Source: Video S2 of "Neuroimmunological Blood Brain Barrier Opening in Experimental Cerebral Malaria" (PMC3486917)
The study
The authors infect mice with different rodent malaria parasites (Plasmodium berghei or P. yoelii strains) and use confocal microscopy through a cover-slipped cranial window in living, anaesthetised animals to watch infected red cells, other blood cells and plasma in small vessels of the brain cortex.

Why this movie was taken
It illustrates how blood velocity can be read from such recordings. The mouse (Swiss Webster according to the matching figure) is infected with P. yoelii 17XL expressing a red fluorescent protein (PyXL-RFP), so infected red cells are red. Injected BSA-FITC (green) labels the plasma in the vessel lumen. Uninfected red cells and other non-fluorescent blood cells exclude the dye and look dark. Because the laser scans slowly, moving cells are distorted: slower cells appear as ovals, faster ones as narrow streaks. The spots outside the vessels are not identified. One view, 25 frames; the printed clock runs from 0.000 to 19.560 s, about 0.8 s per frame. No scale bar is visible in the supplied frames.

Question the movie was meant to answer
How fast does blood move in each branch of the vessel during the recording?

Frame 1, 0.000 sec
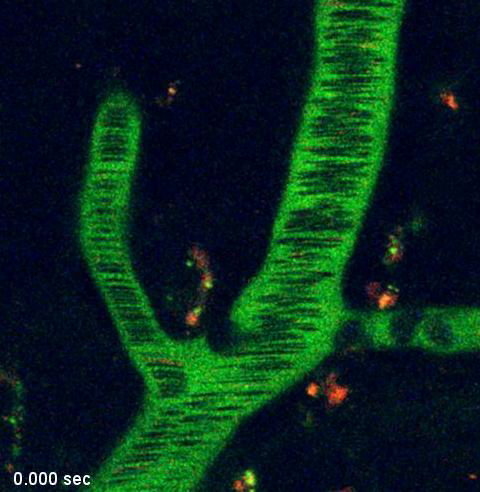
Blood is crossing a branch point in the living mouse cortex at very unequal speeds. A wide vessel meets a narrower one, and a short side branch opens beside the junction. BSA-FITC fills the plasma, so the red cells that exclude it appear as dark shapes. Flow in each branch depends on its pressure drop and resistance, and resistance rises steeply as a vessel narrows or as cells crowd or adhere. Slow scanning turns cell shape into a speed gauge, which the experiment uses to compare the branches.

In the wide vessel and the narrower one, cells are drawn into thin crosswise streaks, so both carry fast flow. Bright plasma along the walls of the wide vessel fits the known tendency of red cells to travel in midstream. The side branch holds a few rounded dark cells, one nearly filling the lumen near its mouth, so blood there is slow or halted; one frame cannot say which. Faint thin PyXL-RFP streaks within the fast stream suggest infected cells moving with it, and none is plainly stuck to the wall. Flow direction, and whether these are venules or arterioles, remain open. The spots outside the vessels are unidentified; perivascular phagocytes with autofluorescent or ingested material are one guess.

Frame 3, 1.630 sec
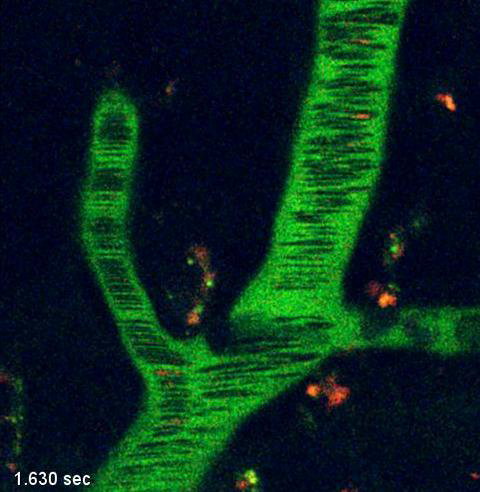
The side branch is slow but open, and it drains into the wide vessel. The cell that nearly filled its mouth is gone within 0.8 s, leaving plasma there, and the cells behind it keep their shapes and order while shifting toward the junction. They advance about 0.4 to 0.5 cell diameters per frame, or roughly 3 to 4 µm/s if each is about 6 µm across, and a new one enters at the far end. That rules out a lasting plug at the mouth and makes this branch a tributary of the wide vessel.

The wide vessel keeps its thin streaks, so fast flow persists. PyXL-RFP streaks appear at new places in successive frames, as expected if infected cells travel with the stream rather than adhere. In the narrower vessel, flow now looks uneven: taller dark shapes lie in its far part while thin streaks continue near the junction. These may be briefly slowed red cells, clustered cells or a larger leukocyte.

A plasma-rich gap spans the wide vessel just beside the junction, probably from uneven spacing of red cells, but the junction outline also shifts there, so tissue motion or focus change could contribute.

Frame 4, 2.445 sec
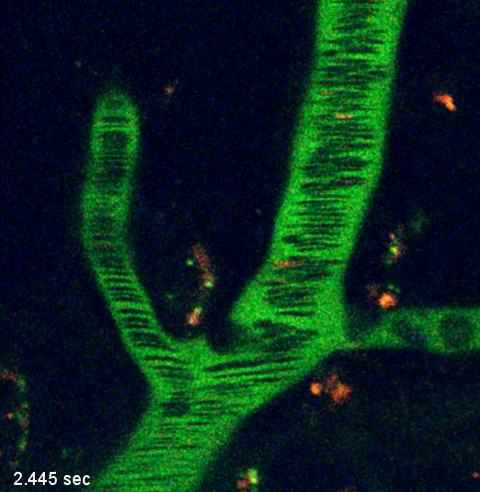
Blood keeps moving fast through the wide vessel, and the plasma-rich gap beside the junction has refilled with thin red-cell streaks within 0.8 s. That favours uneven red-cell spacing in moving blood over a lasting cell-free pocket. PyXL-RFP again appears as thin streaks in the stream, with no rounded infected cell held at the wall.

Where the wide and narrower vessels meet, their cells stay in separate lanes divided by a plasma-rich seam, also present in the previous frame. Two cell-poor wall layers merging at a confluence would leave such a seam in laminar flow, so this is probably a venular convergence. The streaks of the two streams lean in opposite senses as they approach each other, which fits both running toward the junction if lines are scanned from top to bottom; the reverse scan order would reverse both.

The narrower vessel still has a taller dark shape near its far end and thin streaks toward the junction. The side branch keeps creeping inward at about 0.4 cell diameters per frame. Its leading cell has now reached the mouth, darkening and apparently pinching it, and a rounded cell follows behind the next one.

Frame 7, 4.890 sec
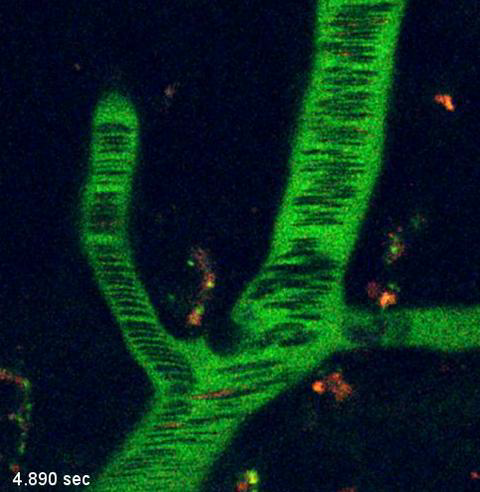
The side branch is emptying into the wide vessel, and its creeping cells are speeding up. The cell at the mouth slips out, clearing it, and the next two advance 1.7 cell diameters in 2.4 s, about 0.4 diameters in the first frame interval and 0.6 to 0.7 in each of the next two. If a cell is about 6 µm across, that is near 3 µm/s rising to about 5. The gap between the two closes until they touch, and cell-poor plasma follows them. The darkened mouth was therefore a passing cell, not a lasting constriction. Each cell that leaves a narrow branch lowers its resistance, so the acceleration may come from the lumen clearing; a pressure change is another possibility.

The wide and narrower vessels still carry thin streaks, so fast flow persists there. The narrower vessel's tall dark shapes come and go, which fits passing clusters or brief slowing. Thicker slanted streaks and an oval opposite the mouth may mark local slowing. PyXL-RFP streaks now lie in the common trunk, consistent with infected cells moving freely with the blood.

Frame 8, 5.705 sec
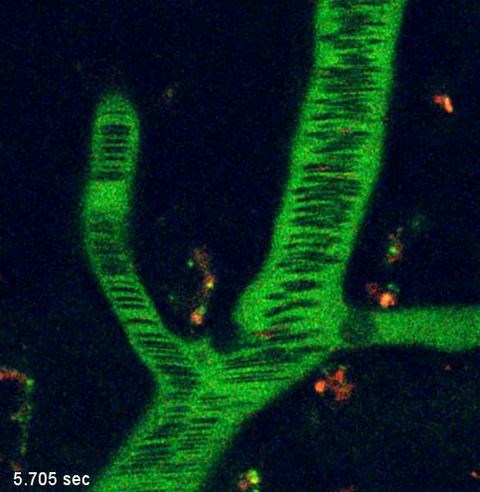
The side branch keeps draining slowly into the wide vessel. The leading cell of the pair has probably been released into the junction, while its follower has advanced about one cell diameter in 0.8 s to fill the mouth. Behind it the visible lumen holds only plasma, so this tributary is now delivering few cells. Such cell-poor inflow is known where small branches receive less than their share of red cells upstream, though slow, irregular passage would also leave gaps.

Just above the mouth, the oval and broad dark streaks have given way to separate, thinner streaks, so any slowing there was brief. Cells still look thicker here than upstream, which fits slower flow where the lumen widens, and the corner recess holds only plasma.

The narrower vessel carries a plasma gap where a tall dark shape lay, supporting passing clusters over adhesion. A PyXL-RFP streak now lies in the bend, with no infected cell visibly held.

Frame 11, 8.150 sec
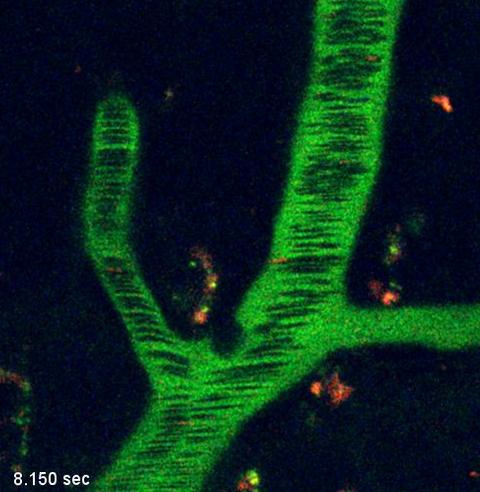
The side branch has emptied its last visible red cell into the wide vessel and now holds only plasma. The cell filling its mouth left within 0.8 s, and none has followed through 8.15 s. This supports cell-poor inflow, but it also removes the speed gauge: evenly labelled plasma looks the same whether it is creeping, speeding up or stopped.

Fast flow persists in the wide vessel. The narrower vessel pulses more: rounded or arched dark shapes occupied its far part at 6.5 and 7.3 s, then gave way mostly to thin streaks by 8.15 s. Red cells there probably slowed and sped up again, although passing clusters could contribute.

PyXL-RFP streaks now lie in the narrower vessel, the trunk and beside the wall of the wide vessel. Such wall-side streaks are thin and do not persist in place, arguing against firm adhesion. The dark notch between the merging vessels is tissue outside the lumen and has not changed, so no dye-excluding cell has lodged there.

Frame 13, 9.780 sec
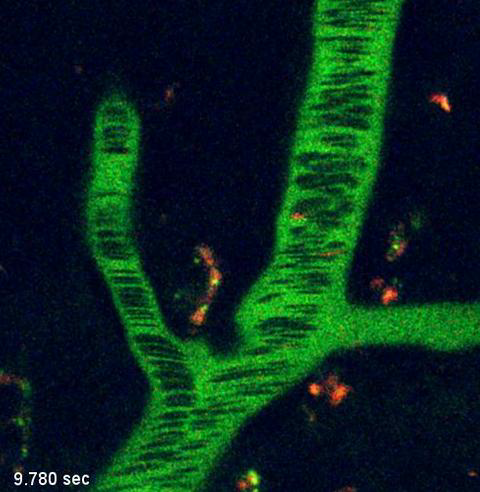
Blood in the wide vessel probably slowed briefly. By 9.78 s its midsection holds thick, curved dark cell shapes where thinner streaks ran at 8.15 s, while thin streaks remain above and below. Closely packed cells could add to the thickening. Because each frame is scanned line by line over about 0.8 s, position along the vessel is also time, so this band may record one slow moment rather than one slow place. Heartbeat-driven pulsation is a plausible cause, though unproven here.

The narrower vessel also stays uneven: mostly thin streaks at 8.97 s give way to a plasma gap, a dark cluster at its far end and broader arched shapes near the junction.

In the same slow band, a PyXL-RFP cell near the wall appears as a short, thicker spot, absent 0.8 s earlier. This suggests slower passage; brief contact is possible, but one frame cannot show adhesion. The side branch still holds only plasma, so its speed is unreadable.

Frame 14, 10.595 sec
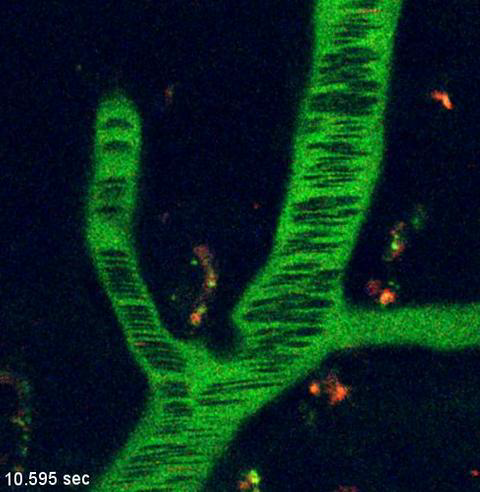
The wide vessel has recovered from its apparent slowing: the thick, curved cells in its midsection have given way mostly to thinner streaks within 0.8 s. Thicker dark bands now lie farther upstream and near the junction, separated by thin streaks, so speed or cell packing is still fluctuating. A mouse heart usually beats several times during one such scan, so repeated bands could reflect pulsation, but their uneven spacing leaves cell clustering just as likely.

The short PyXL-RFP spot near the wall is gone, which argues against firm adhesion and favours an infected cell passing slowly. A thin PyXL-RFP streak now lies in the narrower vessel near the confluence, and others lie in the trunk and upstream wide vessel, consistent with infected cells moving freely.

The narrower vessel carries arched cells separated by plasma gaps in its far part, but thinner streaks closer to the junction. Red cells also extend farther into the wide vessel's corner recess, so that pocket is not permanently cell-free. The side branch still shows only plasma, leaving its speed unreadable.

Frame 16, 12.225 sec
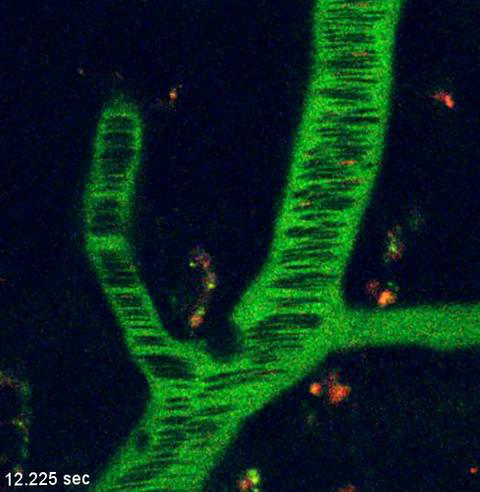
A rounded, dye-excluding cell now sits in the plasma layer along the trunk wall, just downstream of the confluence on the narrower vessel's side, while thin red-cell streaks pass beside it. Its nearly undistorted shape means it is moving much more slowly than the midstream cells. A faint shadow lay almost in the same place 0.8 s earlier, so it may already have been there. In related work, leukocytes arrest in cortical postcapillary venules of mice with heavy P. yoelii 17XL infection (PMC4256476), so a leukocyte is possible. However, its shadow is only about half to two-thirds as wide as the cells that crept through the side branch, so a red cell, or only the edge of a larger cell in the optical section, is as likely. Rolling, adhesion and slow passage cannot yet be separated.

The narrower vessel has refilled with cells: its far part, gappy at 10.6 s, holds closely stacked dark cells, and a thick lens-shaped one lies near its outlet, suggesting continued uneven flow. The wide vessel runs mostly in thin streaks, with a thicker cluster beside the junction. PyXL-RFP streaks again change position, without visible arrest. The side branch still holds only plasma, so its speed remains unreadable.

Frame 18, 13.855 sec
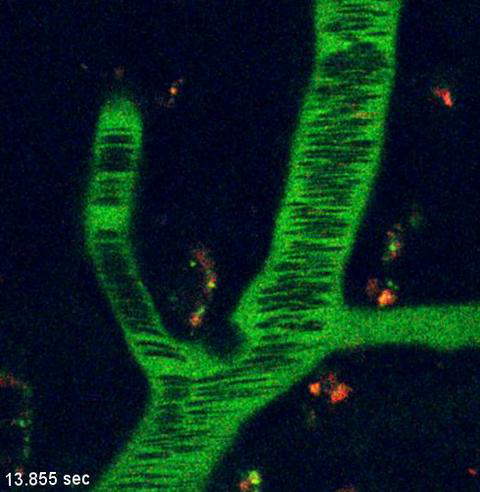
The rounded cell on the trunk wall has moved on, so it was not firmly stuck. At 13.04 s a similar dark shape lies slightly farther downstream along the same wall, and by 13.86 s it is gone. If this is one cell, it crept for about a second while midstream red cells streaked past, fitting a rolling leukocyte or a cell slowed beside the wall.

The narrower vessel now carries red cells in a dense train: its midsection is almost continuously dark with faint fine streaks, bounded by plasma-rich gaps. Such bunching is known in narrow vessels when a slower cell holds up those behind it, though no such cell is identifiable here.

In the upstream wide vessel, a broad, rounded dark mass spans most of the lumen just behind a plasma gap. A cluster, a large leukocyte or momentary slowing could each produce it; thin streaks elsewhere show continued fast flow. PyXL-RFP streaks remain sparse and transient, and the side branch holds only plasma.

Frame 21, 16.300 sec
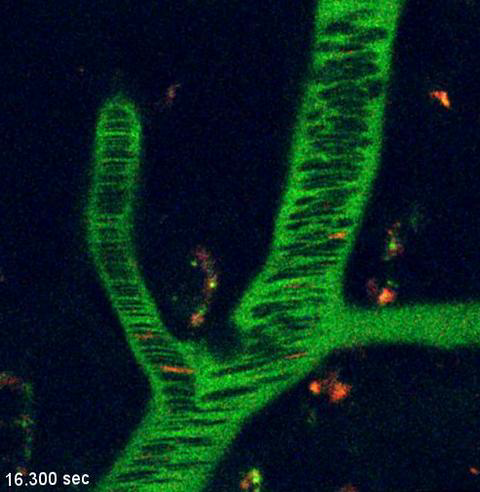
Blood has slowed or clumped in the upstream wide vessel while the narrower tributary has become smoother. Over 2.4 s, thick dark shapes appear in the wide vessel, first near the junction, then in midsection. By 16.3 s its upstream half holds broad, irregular cells, some rounded beside the wall, although thinner streaks remain lower down. Over the same period, the narrower vessel fills its plasma gaps and carries closely spaced, thin streaks along its length. At the same height both vessels are scanned at nearly the same instant, so this contrast weakens my earlier suggestion of a shared heartbeat pulse. Separate upstream supply, or crowding and aggregation of cells, probably contributes.

Infected cells are more evident: PyXL-RFP streaks lie in both vessels and beside the confluence. Most are thin, fitting free transport; a shorter one near the wide vessel's wall may be passing slowly, and adhesion is not shown. The plasma seam still separates the merging streams, and the side branch still carries only plasma.

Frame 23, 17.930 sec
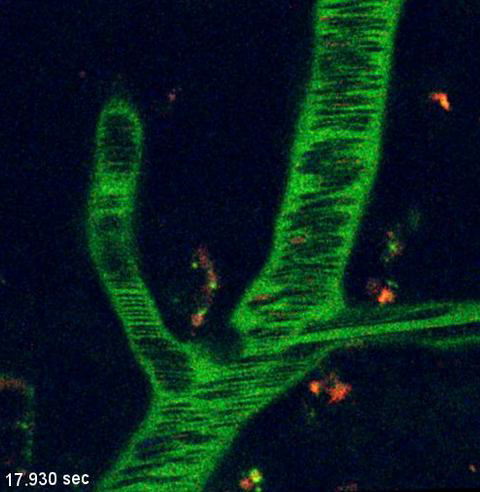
Red cells have surged back into the side branch after about ten seconds of plasma only. The branch was still cell-free at 17.12 s, yet by 17.93 s long dark streaks fill about two-thirds of it and reach the junction. Because this branch runs nearly along the scan lines, cells moving fast stretch lengthwise; the rounded cells that crept through earlier did not. Their slant gives a direct speed: each scan line, about 1.6 ms later than the last, finds them displaced by roughly a fifth to a quarter of a cell diameter. That is more than 100 diameters per second, or about 0.7 to 0.9 mm/s if a cell is 6 µm wide, about a hundred times or more the earlier creep. Their lean fits flow into the wide vessel if scanning runs from top to bottom, as cell distortion in the study's Video S1 suggests. Finer, denser streaks in the trunk just past the mouth fit this added inflow.

The abrupt switch weakens my earlier idea of steady cell-poor inflow. An upstream plug, perhaps a leukocyte, that held back red cells while plasma seeped past and then gave way is a plausible guess; brief stalls are known in mouse cortical capillaries (PMC12340613). A pressure shift between branches is another.

The wide vessel still mixes thin streaks with a broad dark mass in midsection, and the narrower vessel has lost its smoothness, with thick dark shapes in its midsection and outlet. PyXL-RFP cells keep changing position, without visible arrest.

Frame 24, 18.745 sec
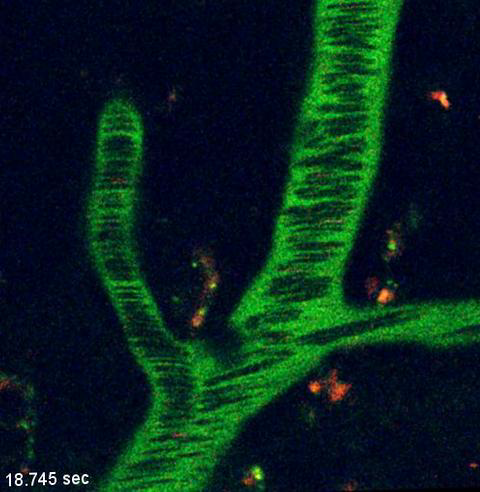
The side branch is still delivering red cells, but the surge is thinning and slowing. Cells now occupy about a third of the lumen instead of two-thirds, with one long dark streak running out through the mouth and another entering at the far end. The streaks slant more steeply than at 17.93 s, so speed has fallen to roughly half, about 0.3 to 0.5 mm/s if a cell is 6 µm wide; that is still many tens of times faster than the early creep. A short, dense burst would fit red cells piling up behind a temporary plug and then being released together, but a passing pressure shift would look similar.

In the wide vessel, the broad mass in midsection has given way to separate streaks, so that crowding or slowing was transient. A thick dark shape now lies just above the junction, either a cluster or locally slower cells. The narrower vessel has lost its thick shapes and carries a more even, closely spaced train that stays in its own lane as it enters the trunk. Thin PyXL-RFP streaks lie at new places in both vessels and the trunk, with no visible arrest.

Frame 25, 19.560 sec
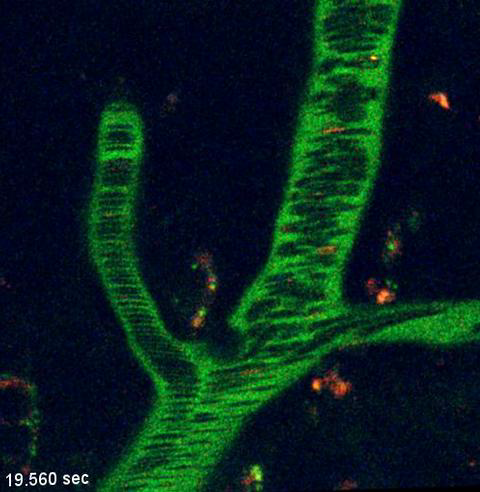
The side branch is still feeding red cells into the wide vessel, at about the reduced level it settled to 0.8 s earlier. Long, thin dark streaks run along its upper wall and out through the mouth, with plasma filling the rest of the lumen farther back. Cells again occupy about a third of the lumen, and the streaks' slant still gives roughly 0.4 to 0.5 mm/s if a cell is 6 µm wide. A dense first surge followed by steadier, sparser delivery fits a released holdup that reopened the branch; a lasting pressure shift between branches would also fit.

The thick shape above the junction has broken into separate streaks, and red cells again occupy the corner recess. Farther upstream, a broad, irregular dark mass surrounded by plasma suggests another cluster, a leukocyte or brief slowing. PyXL-RFP cells there vary from thin streaks to a short, thicker oval, so some probably pass more slowly; arrest is not shown.

The narrower vessel carries fine, closely spaced streaks toward a darker, crowded outlet. Over the recording, its flow and the wide vessel's stay mostly fast but uneven, with cells crowding all three larger segments somewhat more toward the end, though slow focus drift could add to that. The side branch switches from creeping cells to plasma to faster flow. One velocity per branch would miss this.

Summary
Blood from two vessels and a short side branch probably converges into one venular trunk. The side branch visibly drains into the wide vessel, the plasma seam between the two larger streams fits laminar merging, and their streaks lean as expected for flow toward the junction if scanning runs top to bottom. BSA-FITC marks the plasma, dye-excluding cells show motion, and each branch's pressure drop and resistance set its flow.

The wide and narrower vessels stayed mostly fast but uneven. Cells thickened briefly in the wide vessel at 9.8 s and more extensively around 16.3 s, while the narrower vessel alternated between plasma gaps and dense trains (13.9 s). In the side branch, rounded cells crept toward the junction from the start, speeding up until 5.7 s. Only plasma was visible from about 6.5 to 17.1 s, then fast red cells returned at 17.9 s and continued, sparser and slower, to 19.6 s. PyXL-RFP cells appeared mainly as thin, transient streaks; a few shorter ones probably passed slowly. None visibly arrested, though 20 s in one view cannot exclude adhesion elsewhere.

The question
Largely, as estimates. The movie has no scale bar, so speeds assume that a slow side-branch cell is 6 µm wide and that about 500 lines are scanned per 0.8 s frame.

The side branch crept at about 3 µm/s from 0 to 3.3 s, rising to about 8 µm/s by 5.7 s. It was unreadable from 6.5 to 17.1 s. At 17.9 s the slant of its stretched cells gives about 0.7 to 0.9 mm/s, then about 0.3 to 0.5 mm/s from 18.7 to 19.6 s, roughly a hundred times the creep.

In the wide and narrower vessels, the flattening of PyXL-RFP cells suggests about 0.3 to 0.7 mm/s, assuming round parasites carried along the scan direction. Laser scanning is known to distort apparent cell size this way (PMC6610068), but orientation also changes it, so this is rough. Even the shorter PyXL-RFP spots probably moved at a few tenths of a mm/s. The ranking of these two vessels is unresolved. Calibrated speeds need pixel size, line time and confirmed scan direction.

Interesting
First, the side branch switched from creeping cells to plasma to fast flow. The switch is clear; its cause is not. An upstream plug that let plasma seep past, or shifting pressure between branches, could explain it. Imaging upstream with labelled leukocytes and platelets, alongside fast line scans, would separate these.

Second, a rounded cell lingered at the trunk wall at 12.2 s, lay about a quarter of its own length farther downstream at 13.0 s and was gone by 13.9 s. Slow movement is likely. Its identity is open, since its shadow was smaller than the side-branch cells. Anti-CD45 labelling, selectin or integrin blockade and faster imaging would test for a rolling leukocyte.

Third, the wide vessel held broad, irregular dark masses at 16.3 and 19.6 s while the narrower vessel kept mostly fine streaks, and cells crowded both vessels and the trunk more in the last third. Red-cell aggregation or changed upstream supply could cause this; slow focus drift may add to the crowding. Heartbeat-synchronised fast scans, labelled red cells and uninfected controls would help.

